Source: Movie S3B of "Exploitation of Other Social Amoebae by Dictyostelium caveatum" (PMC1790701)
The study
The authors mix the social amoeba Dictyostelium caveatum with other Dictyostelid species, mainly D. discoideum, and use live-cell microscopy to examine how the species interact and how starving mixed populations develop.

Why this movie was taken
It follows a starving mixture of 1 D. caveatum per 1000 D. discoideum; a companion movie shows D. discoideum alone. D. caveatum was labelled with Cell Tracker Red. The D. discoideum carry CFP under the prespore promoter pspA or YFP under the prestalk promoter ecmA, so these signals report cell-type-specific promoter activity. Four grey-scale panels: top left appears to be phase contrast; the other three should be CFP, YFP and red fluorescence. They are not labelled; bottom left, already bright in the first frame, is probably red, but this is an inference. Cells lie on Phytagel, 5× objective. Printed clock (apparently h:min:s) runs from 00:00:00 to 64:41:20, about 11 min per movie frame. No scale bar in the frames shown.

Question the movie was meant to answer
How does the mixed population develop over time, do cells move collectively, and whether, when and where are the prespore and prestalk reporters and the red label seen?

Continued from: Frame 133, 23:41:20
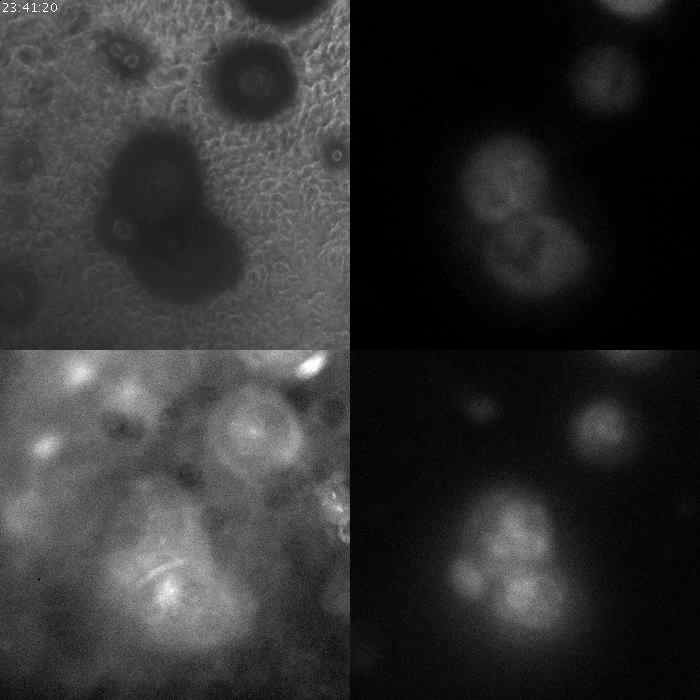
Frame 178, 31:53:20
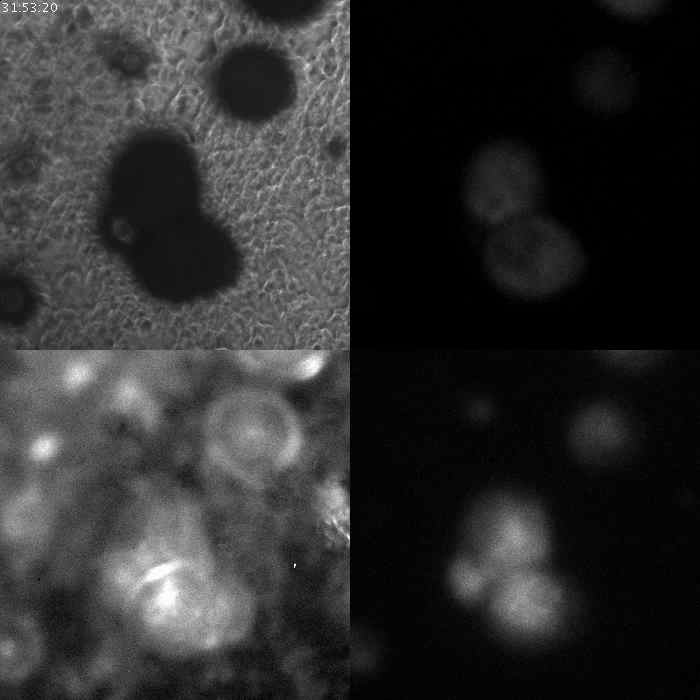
The mounds remain arrested for another eight hours while losing cell-type reporter signal. None raises a tip or migrates, and the joined pair keeps almost exactly the same outline. Once the fog clears, ecmA-YFP is back near its earlier level, but pspA-CFP returns to only about half its peak of six hours before, so the prespore signal had gone on falling behind the fog. Between about 25:00 and 31:53 CFP then loses roughly half its remaining strength or more in each large mound, and YFP about a third. YFP's grainy pattern in the joined pair smooths by about 30:36. Phase texture and the red signal stay strong, so fogging explains this poorly.

Differentiated cells may be shutting off these promoters or being eaten, though bleaching could contribute. In a companion movie with the same mixture, a general GFP label in *D. discoideum* also declines over these hours, which favours loss of prey over promoter shutdown alone.

The central mound's red core persists, while the red-marked seam broadens by about half, mainly from 29:00. Labelled *D. caveatum* may be gathering at this interface, but a fold could also brighten it. The CFP-poor core becomes less distinct as its surroundings dim. If predators are dividing, dilution of Cell Tracker would hide their increase; steady red therefore cannot rule out growth. Engulfment remains unresolved.

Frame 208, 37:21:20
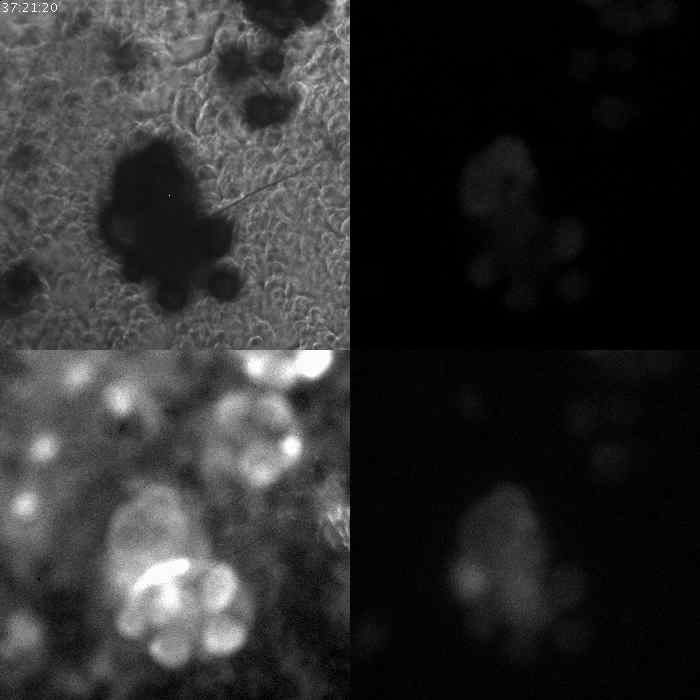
The arrested mounds are breaking up into smaller rounded bodies, so morphogenesis has restarted. Beads appear along the central mound's lower edge by 34:37, and the upper-right mound is lobed by 35:32 and split into several bodies by 37:21. The left mound also buds, but its lobes later become less distinct.

The first fruiting structure appears at the same time. From about 35:50 a slender, elongated body approaches the central mound from open ground beyond it, and as it comes into focus between 36:15 and 37:10 it leaves a straight, thin line behind. By 37:21 the body has reached the mound's edge and only the line remains. A cell mass laying a stalk as it advances fits this best; a fibre would not grow out behind a moving body.

The red signal brightens in many lobes and along the seam, which roughly doubles in width, while ecmA-YFP drops sharply after 33:42 and pspA-CFP keeps falling. A general optical loss would not spare red. *D. caveatum* feeds on its neighbours, so well-fed predators are probably now starving and re-aggregating. *D. discoideum* subdividing into new centres remains possible. The lobes' faint CFP could be surviving prey, ingested reporter or autofluorescence, and thickness may add to red. Engulfment remains unresolved.

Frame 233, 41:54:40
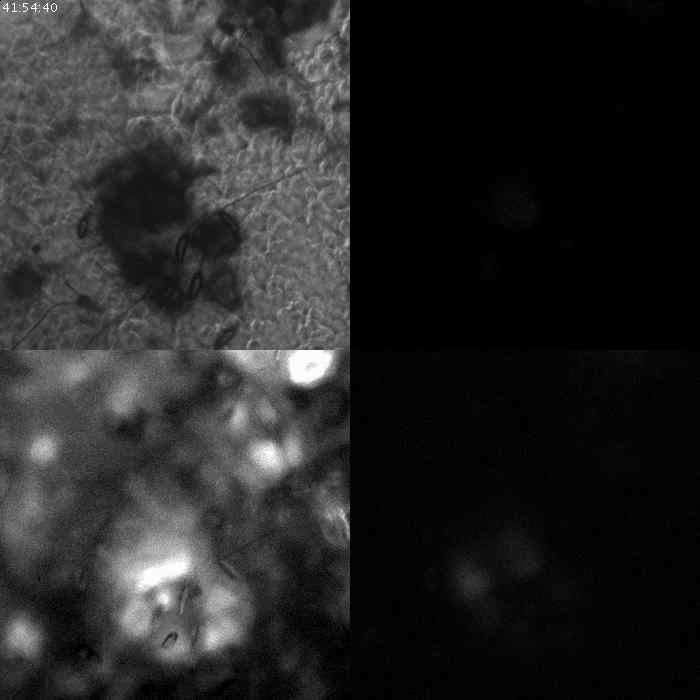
The mixed population is now culminating in several places. From about 39:00–39:21, narrow projections and elongated, dark-edged bodies appear around the lobes and the small left-hand mass. More follow by 41:10–41:54, some on thin lines, including a body beside the small left-hand mass that looks like a sorus on a stalk. Meanwhile the central mound, then the left one, becomes paler and ragged in phase, as if cells are leaving to rise on stalks above the gel. Small slugs could look similar from above, and spores are not resolved. The line laid down by the first advancing body has barely changed since 37:21, as expected of a finished stalk.

pspA-CFP falls almost to background and ecmA-YFP survives mainly in a few patches, the clearest being the prestalk-rich lobe set aside many hours ago, and neither marks the new structures. In the companion movie, culminating *D. discoideum* keep clear ecmA-YFP, although pspA-CFP fades in many of them. Well-fed *D. caveatum* are therefore the likelier builders. Faded reporters and weak red in thin, out-of-focus structures leave their identity unproven. Red persists at the seam and lower lobes but dims in the left mound and breaks up in the upper-right one.

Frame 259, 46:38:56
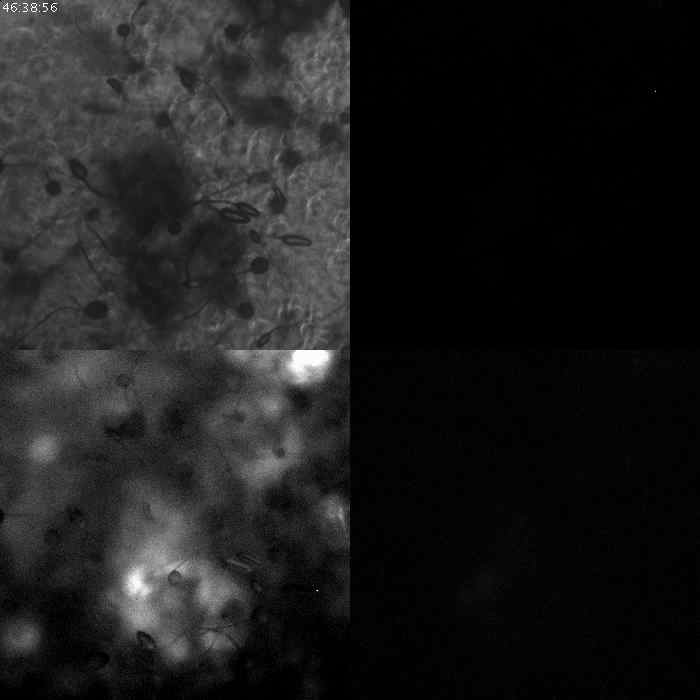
The mixed population is now clearly culminating: many small fruiting bodies stand around and over the old mounds. Elongated bodies multiply from about 42:38. Round, dark heads on thin lines become common by 44:16 and are widespread by 46:38, so sori on stalks are now a better reading than the small slugs I had kept open. In dictyostelids, prestalk cells build the stalk while prespore cells ride up and round into a sorus; spores are not resolved here. Elongated bodies near the central mound suggest that culmination is staggered, though tilted sori could look similar.

The mounds become paler and more diffuse, consistent with cells leaving them, although the final phase image is also hazier. The red seam breaks up, leaving a bright patch to one side, and the upper-right mound dims.

pspA-CFP is at background and ecmA-YFP almost gone, even from the prestalk-rich lobe that held it longest, with neither marking the sori. This favours *D. caveatum* as builder. However, the sori are dark silhouettes even in the red signal, so diluted dye or shading leaves their identity unproven.

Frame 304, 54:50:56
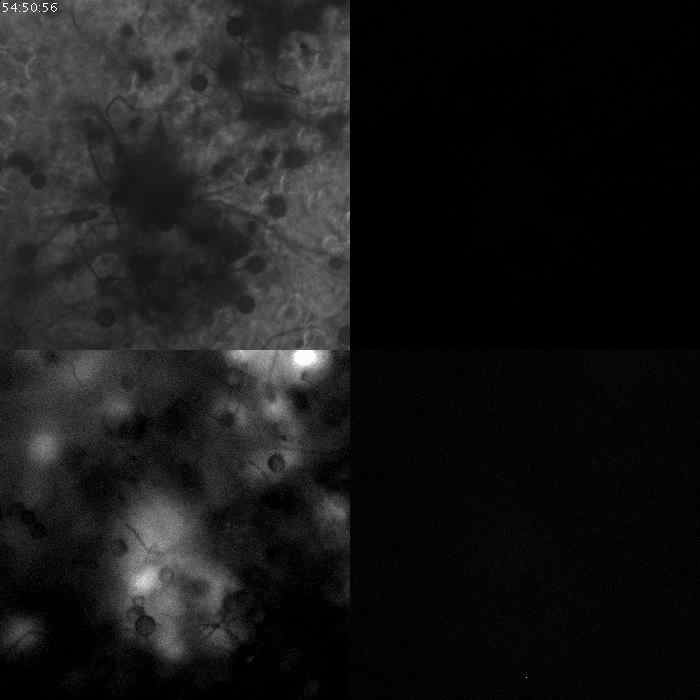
Culmination continues in a staggered way: most elongated bodies turn into stalked, rounded sori, but new ones still rise. The elongated bodies beside the central mound are gone by about 50:39, while round heads persist, including one at the end of a long line leading away from the mound. Near the red seam, one elongated body at 48:06–49:22 is replaced by a compact round one. A curved body crossing the left mound at 49:22–50:39 leaves a thin line, probably its stalk. These changes favour staggered culmination over tilted sori.

Further elongated bodies appear along the left mound's edge and below it at about 51:12–52:18, then round up or are lost to view, and another approaches the left mound from one side between 54:18 and 54:50. Most finished sori meanwhile hold their places, as expected once cells become dormant spores, which are not resolved here. The left mound remains dark, with radiating lines, probably many stalks rising from a residual base.

pspA-CFP and ecmA-YFP are now at background, so little reporter-active *D. discoideum* remains detectable. The bright red patch lasts until about 53:45, then dims; the sori stay dark in red, leaving the builders' identity unproven.

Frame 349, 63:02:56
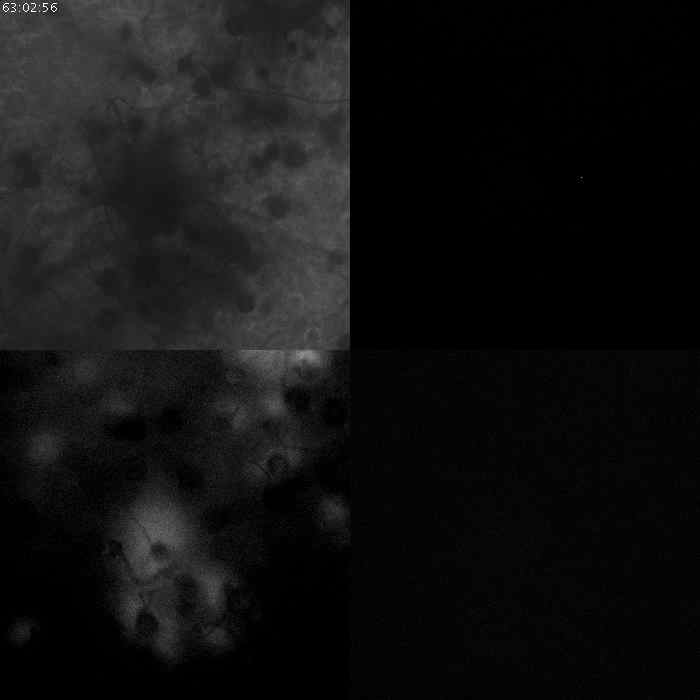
The mixed population is completing its last fruiting bodies. The elongated body left of the left mound closes on it by 55:56, leaving a line behind. Another slender body lies between the mounds at about 56:30–57:00. One on the left mound at 57:46–58:18 shortens into a small round head on a line by about 58:50, and a further one moves about beside two finished sori until roughly 59:24. This is late culmination seen in progress, one small group after another. Beside the left mound, a dark body enlarges by 56:07 and by 59:02–60:18 has a thick line joining it to the mound; late culmination probably explains that too, but a sagging or toppling fruiting body could look the same. After about 60 h no new elongated body can be made out, and most round sori keep their positions, as expected of dormant spores, though spores are not resolved.

The red signal and phase contrast dim together at 57:34, recover by 59:02–60:18, then fade again, so condensation or defocus is likelier than cell loss. The earlier red dimming may have been partly optical too.

pspA-CFP and ecmA-YFP stay at background even when the view clears, consistent with continued loss of reporter-active *D. discoideum*. The sori remain dark in red, so *D. caveatum* as builder is still an inference.

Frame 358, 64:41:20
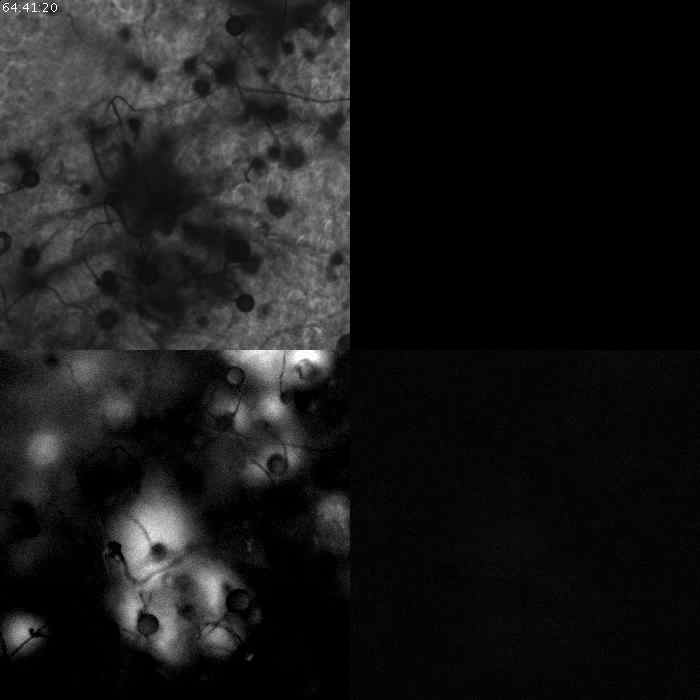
The mixed population ends as stable fruiting bodies, with no new development in this last 1.6 hours. Sori and stalks stay in place while phase and red signals sharpen together, mainly between 63:24 and 63:35, so the preceding fade was optical, as suspected, and some earlier red dimming probably was too.

Strong red glow remains in the residual mound bases, with stalks and most round heads silhouetted against it. Labelled material therefore persists below, perhaps in unculminated *D. caveatum*, remnants or debris, with autofluorescence possible. Some sori have paler centres, but transmitted background glow could explain that, so they are not shown to contain label.

pspA-CFP and ecmA-YFP show no convincing recovery even in the clear view. Their earlier rise, long mound arrest, loss and late culmination fit *D. caveatum* consuming *D. discoideum* and then developing itself. The companion movies support this: *D. discoideum* alone forms slugs by about 12–15 h and fruiting bodies by about 17–21 h, so development here is very late, and in another such mixture a GFP label in *D. discoideum* falls to near background before fruiting bodies spread. Engulfment and the builders' identity still cannot be seen directly in this movie.

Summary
Starving amoebae, mostly *D. discoideum*, aggregate by moving toward shared signals, known from other work to be cAMP, and then diverge into prespore and prestalk cells. Here an even lawn gave way to connected tracts at about 03:05–04:00, thick aggregates by 05:38 and rounded mounds by 08:01. The movie's caption marks differentiation at 06:44; pspA-CFP strengthened from then, and ecmA-YFP was clear by 11:28, with partial spatial sorting. Sparse predators therefore did not prevent aggregation or cell-type gene activation. The main mounds then stayed tipless and stationary until about 34 h. CFP peaked near 19:00 and was at half its peak by 25:00; YFP fell later, mainly after 25:00 and fastest after 33:42. Mounds split into smaller rounded bodies from 34:37 to 37:21. The first body laying a stalk appeared at about 36:15–37:10, more rose from about 39:00, stalked sori were widespread by 46:38, and late culminants kept appearing until about 59:30. The likeliest account is that *D. caveatum* ate *D. discoideum* inside the mounds, then starved and developed itself. Neither engulfment nor the builders' identity was resolved here.

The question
Collective movement is clear: the lawn at 00:00 becomes mounds by 08:01, and adjoining mounds stall until they subdivide by 37:21 and end as many small fruiting bodies at 64:41. The panels are labelled on screen. CFP appears across mounds before YFP; from 20:24 the central mound has a CFP-poor core within strong YFP, and both reporters are at background by about 47 h, the prestalk-rich lobe holding YFP longest. Red is present from the start, enters the mounds, concentrates in cores, seams and lobes, and remains in the bases. Dye dilution, autofluorescence, thickness and condensation prevent it from tracking predator numbers. The companion movie of *D. discoideum* alone shows fingers by about 11:00, slugs by 15:18 and culminants near 20 h, so the mixture differentiates almost on time, then arrests and fruits about a day late. In a second mixture, GFP-labelled *D. discoideum* fade to near background before fruiting bodies spread, whereas GFP persists in fruiting bodies of *D. discoideum* alone. This favours prey loss, though recording lengths and exposures may differ.

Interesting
First, the central mound's CFP-poor core coincides with a red patch and strong YFP (about 20:24–25:08), and by 37:21 this mound is subdividing into distinct bodies while its left neighbour retains more CFP. Predation may begin in the interior and spread unevenly; prestalk sorting is an alternative. I am moderately sure of the pattern, less of its cause. Confocal imaging with stably labelled predators and constitutively labelled prey would test it.

Second, touching mounds keep a red-marked seam from about 14:30 past 37:21, and it widens from about 29 h, just before the mounds break up. It could be a matrix boundary where predators gather, or merely a fold. Its persistence and widening are clear, its nature is not; matrix staining and optical sections, with a predator-free control, would help.

Third, each large mound yields several small fruiting bodies, rising one after another over roughly a day. The builders may have a smaller species-specific group size, or weakened adhesion may fragment the mass. The subdivision is clear, the cause uncertain. Genotyping spores from single sori and comparing pure *D. caveatum* would distinguish these.

